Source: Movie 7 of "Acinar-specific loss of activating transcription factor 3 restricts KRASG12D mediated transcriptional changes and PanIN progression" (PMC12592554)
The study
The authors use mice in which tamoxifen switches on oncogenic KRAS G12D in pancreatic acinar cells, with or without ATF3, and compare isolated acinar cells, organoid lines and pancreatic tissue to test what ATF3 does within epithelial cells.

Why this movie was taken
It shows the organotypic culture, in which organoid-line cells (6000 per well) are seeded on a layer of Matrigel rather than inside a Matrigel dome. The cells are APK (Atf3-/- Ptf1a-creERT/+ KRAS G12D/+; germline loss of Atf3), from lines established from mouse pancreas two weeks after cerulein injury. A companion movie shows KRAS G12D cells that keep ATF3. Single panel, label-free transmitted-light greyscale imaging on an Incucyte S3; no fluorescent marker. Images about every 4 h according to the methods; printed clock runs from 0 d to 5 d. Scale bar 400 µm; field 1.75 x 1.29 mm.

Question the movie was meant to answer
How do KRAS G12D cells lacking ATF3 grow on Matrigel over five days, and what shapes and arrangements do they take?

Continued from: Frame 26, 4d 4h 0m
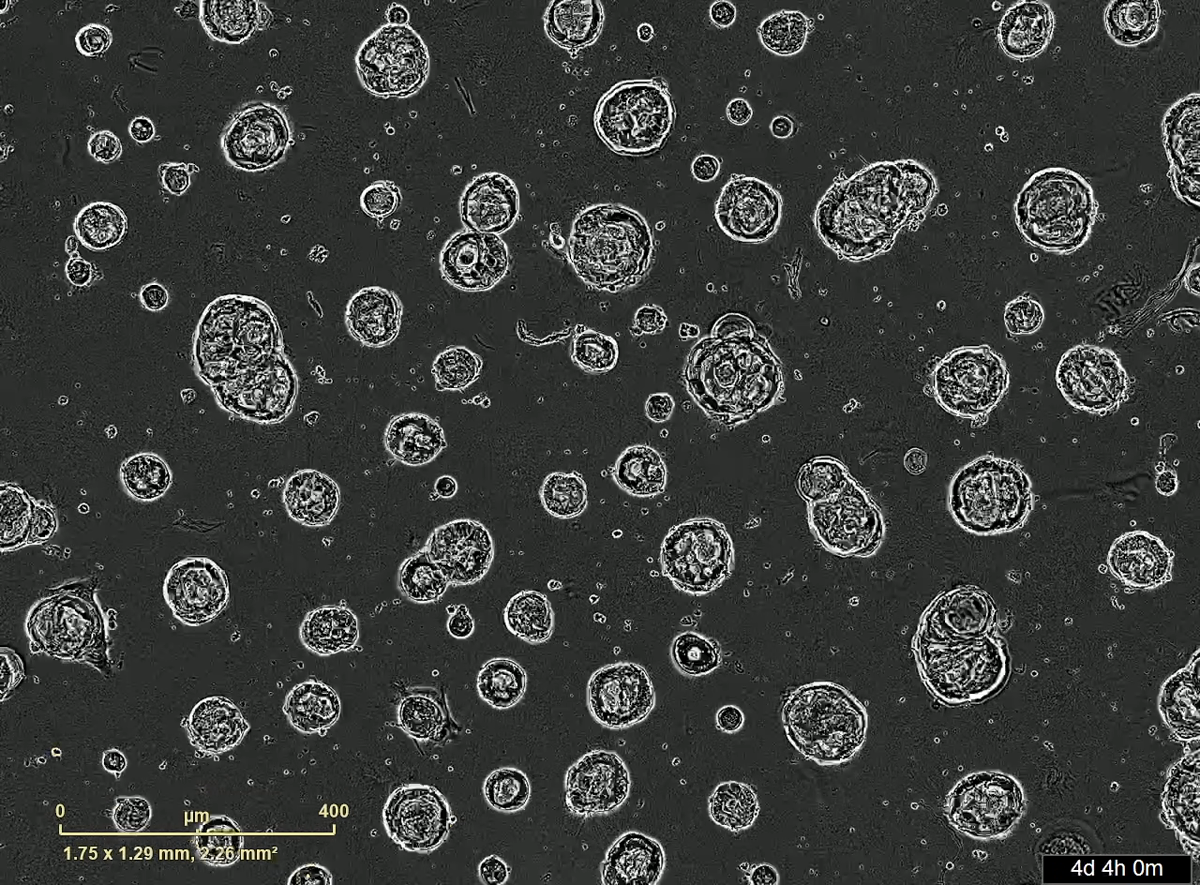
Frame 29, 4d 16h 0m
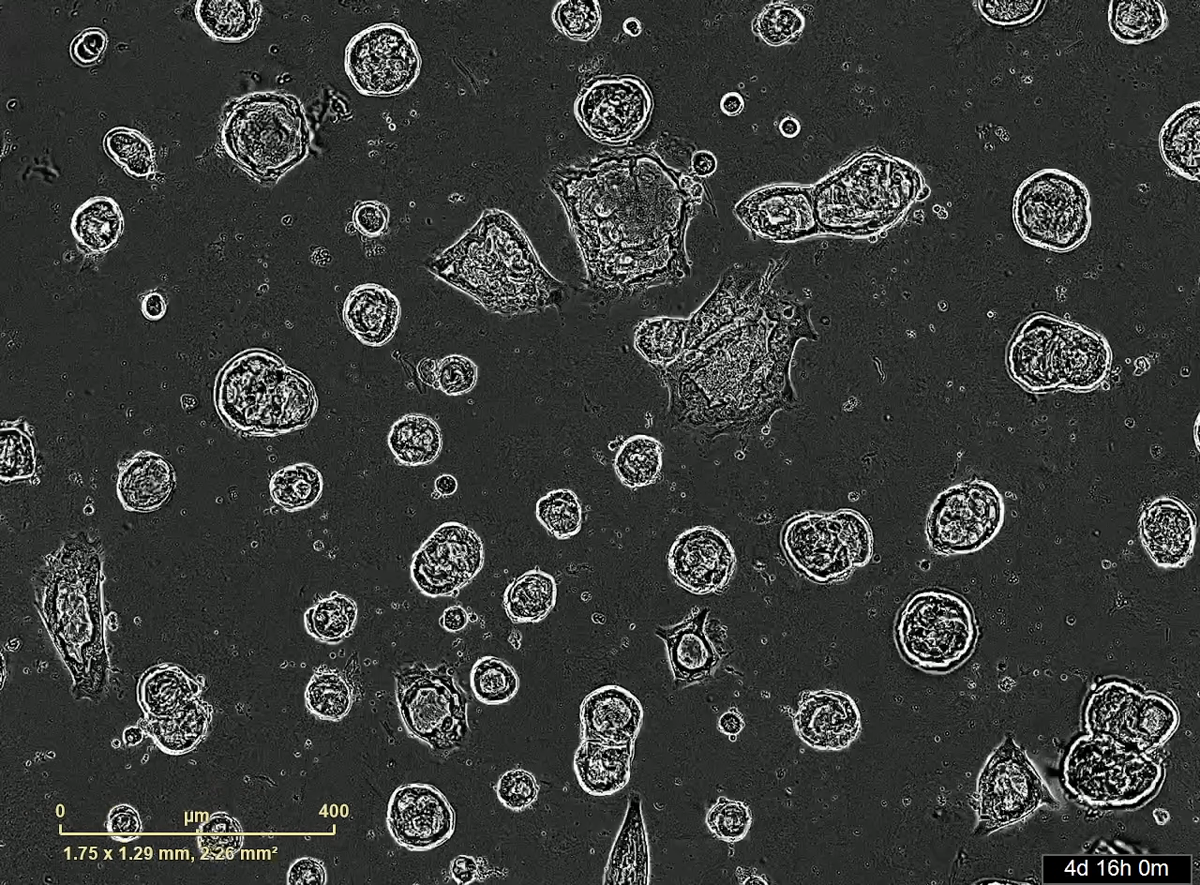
A subset of spheres now switches from rounding up to spreading, so the pointed corners I noted earlier were probably the first stage of this. Three large neighbours, one a freshly fused pair, roughen at their margins by 4d 8h, then become polygonal sheets around 200 µm across by 4d 16h. One covers two to three times its earlier area in 12 h, more than division would readily give, so the cells are mostly flattening, with lumens probably collapsing. Sharp corners joined by inward-curving edges suggest integrin-anchored points under actomyosin tension, with grip on the substrate now beating the cell-cell tension that kept spheres round. Partial EMT could contribute, but spreading clustered among neighbours could also mean thinned or digested gel, perhaps exposing stiff plastic.

Smaller bodies also grow corners, and one becomes a spindle-like sheet about 240 µm long. Most spheres stay smooth and keep fusing: a two-lobed body rounds to about 115 µm, and several new pairs join. The spread sheets nearly touch, but no network has formed.

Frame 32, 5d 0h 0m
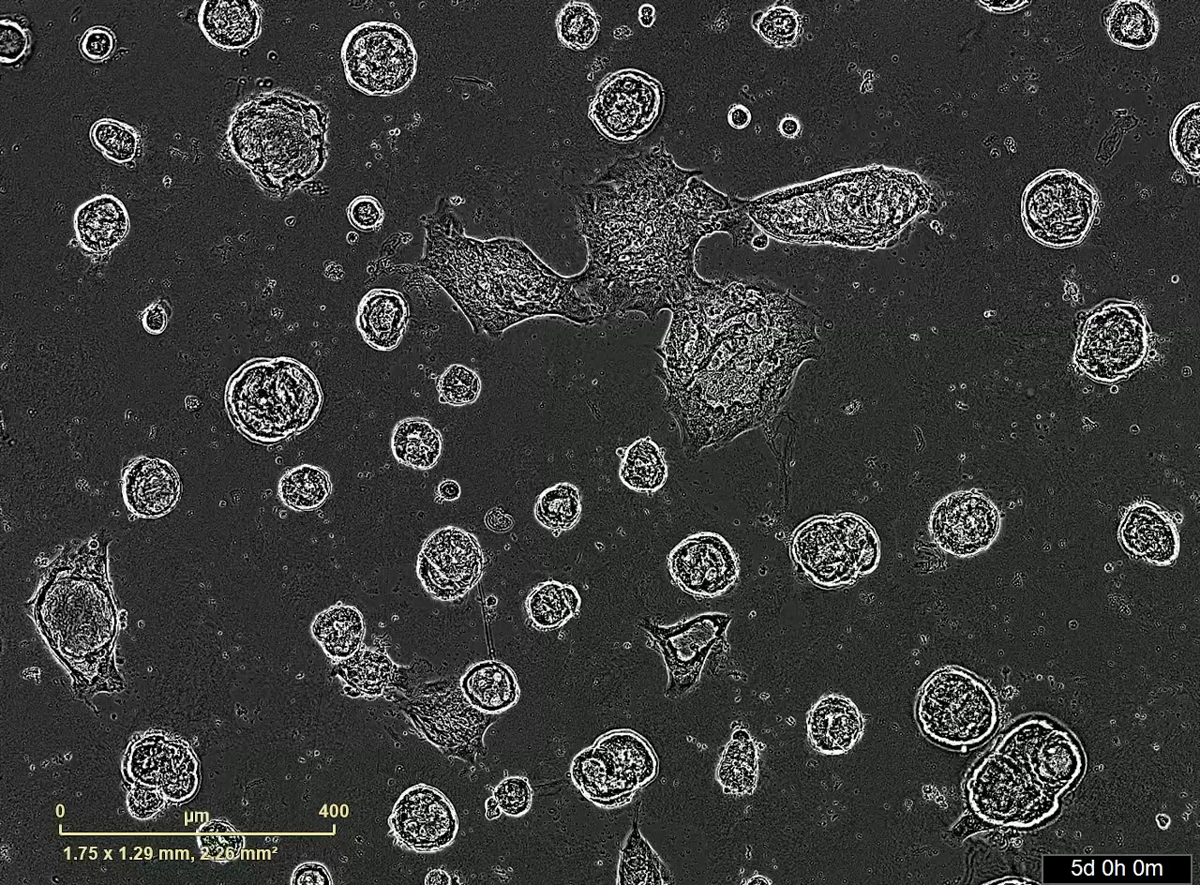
The spread epithelial bodies are now joining into the first real multicellular network. Two of the large sheets touch by 4d 20h, and by 5d 0h all three, plus a neighbouring fused pair that has lost its partition and drawn out into a spindle, form one continuous structure about 750 µm across. Smoothly curved free edges between the lobes suggest actomyosin tension strung between anchored points, with cell-cell junctions carrying the load. A second chain forms as a sphere and a pointed body flatten and link two rounded spheres.

Spreading probably also pulls on neighbours: a three-lobed body shifts roughly 145 µm over a pointed body, and a sphere moves about 115 µm to meet it, though gel slippage could contribute. The first step of spreading can be abandoned: one sphere grows a point by 4d 20h, then rounds up, leaving a fibrous trace.

Most spheres remain smooth, so at five days cysts and connected sheets coexist. In the companion culture, cells that keep ATF3 send out spread bodies by about 16 h, have broad sheets by 2d 16h and cover nearly the whole field by 4 d. Losing ATF3 therefore goes with late, sparse spreading and long-lasting cysts, although that is one field of each genotype.

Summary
Acinar-derived epithelial cells with KRAS G12D and no ATF3 first built rounded spheres, and a few later switched to spreading. At 0 d they were mostly single round cells, 12 to 20 µm across, with some small clumps. By 16 h compact spheres had formed, probably as cells sealed their junctions, polarised on Matrigel laminin and began pumping fluid into lumens. From 1 d 8 h to 3 d 20 h the spheres enlarged in place, probably by division and fluid entry, and also fused: they touched, shared an outer rim, then lost the inner wall. Fewer, larger bodies resulted, many 100 to 150 µm wide. Some swelled and then deflated within 4 h, as leaky, pressurised cysts would. At 4 d 4 h many shrank together, just as the whole culture jumped, so plate handling probably contributed; one fused pair had already grown a pointed corner. By 4 d 16 h three large neighbours had flattened into sheets, as if substrate grip now outweighed the tension that rounds a sphere. By 5 d these and a fused pair had joined into a structure about 750 µm across, while most spheres stayed round.

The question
Largely answered for shape, less so for growth. Without ATF3 these cells form separate, smooth, probably hollow spheres that enlarge and fuse (1 d 8 h, 3 d 4 h), then fused multilobed bodies with a few pointed ones (4 d 4 h), and finally mostly round spheres beside a few spread, connected sheets (5 d 0 h). Spheres and sheets never cover more than about a quarter of the field. The companion KRAS G12D culture that keeps ATF3 looks very different: spread bodies by about 16 h, broad sheets by 2 d 16 h and a nearly covered field by 4 d, even though it began with somewhat fewer bodies. So losing ATF3 goes with spreading delayed by about three days and with cysts that persist. Inside Matrigel domes, both genotypes make rounded cysts, so the contrast may depend on growing on top of the gel. Fusion, swelling and flattening all change size without adding cells, so neither movie measures proliferation, and one field of each genotype needs replicate wells and lines.

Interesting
1. Spheres swell and then lose about 40 to 60% of their volume within 4 h. This could mean pressurised lumens that leak and reseal; in other pancreatic organoids, opening the epithelial barrier is enough to shrink the lumen (PMC12807866). I am fairly confident for the isolated cases, less so for the shared drop at 4 d 4 h, which coincides with plate handling. Faster imaging with a luminal dye, plus CFTR block or forskolin, would test it.

2. Outer rims join hours before internal walls disappear, and volume can fall during remodelling. Large spheres therefore arise partly by merging and may be of mixed clonal origin. I am confident about fusion, but not about lumens joining, although several lumens within one pancreatic sphere do merge under pressure in other work (PMC12238380). Mixing two colours of labelled cells, with ZO-1 and actin staining, would show both.

3. Cells without ATF3 can spread, but late and in few bodies, several of them neighbours, whereas cells with ATF3 spread early and widely. ATF3 may promote substrate grip or partial EMT, or weaken the cell-cell tension that keeps cysts round; gel thickness or line-to-line differences could also contribute, and I can't choose between them. Restoring ATF3 in these lines, gel-thickness mapping, MMP or ROCK inhibitors, and E-cadherin and vimentin staining would separate these.

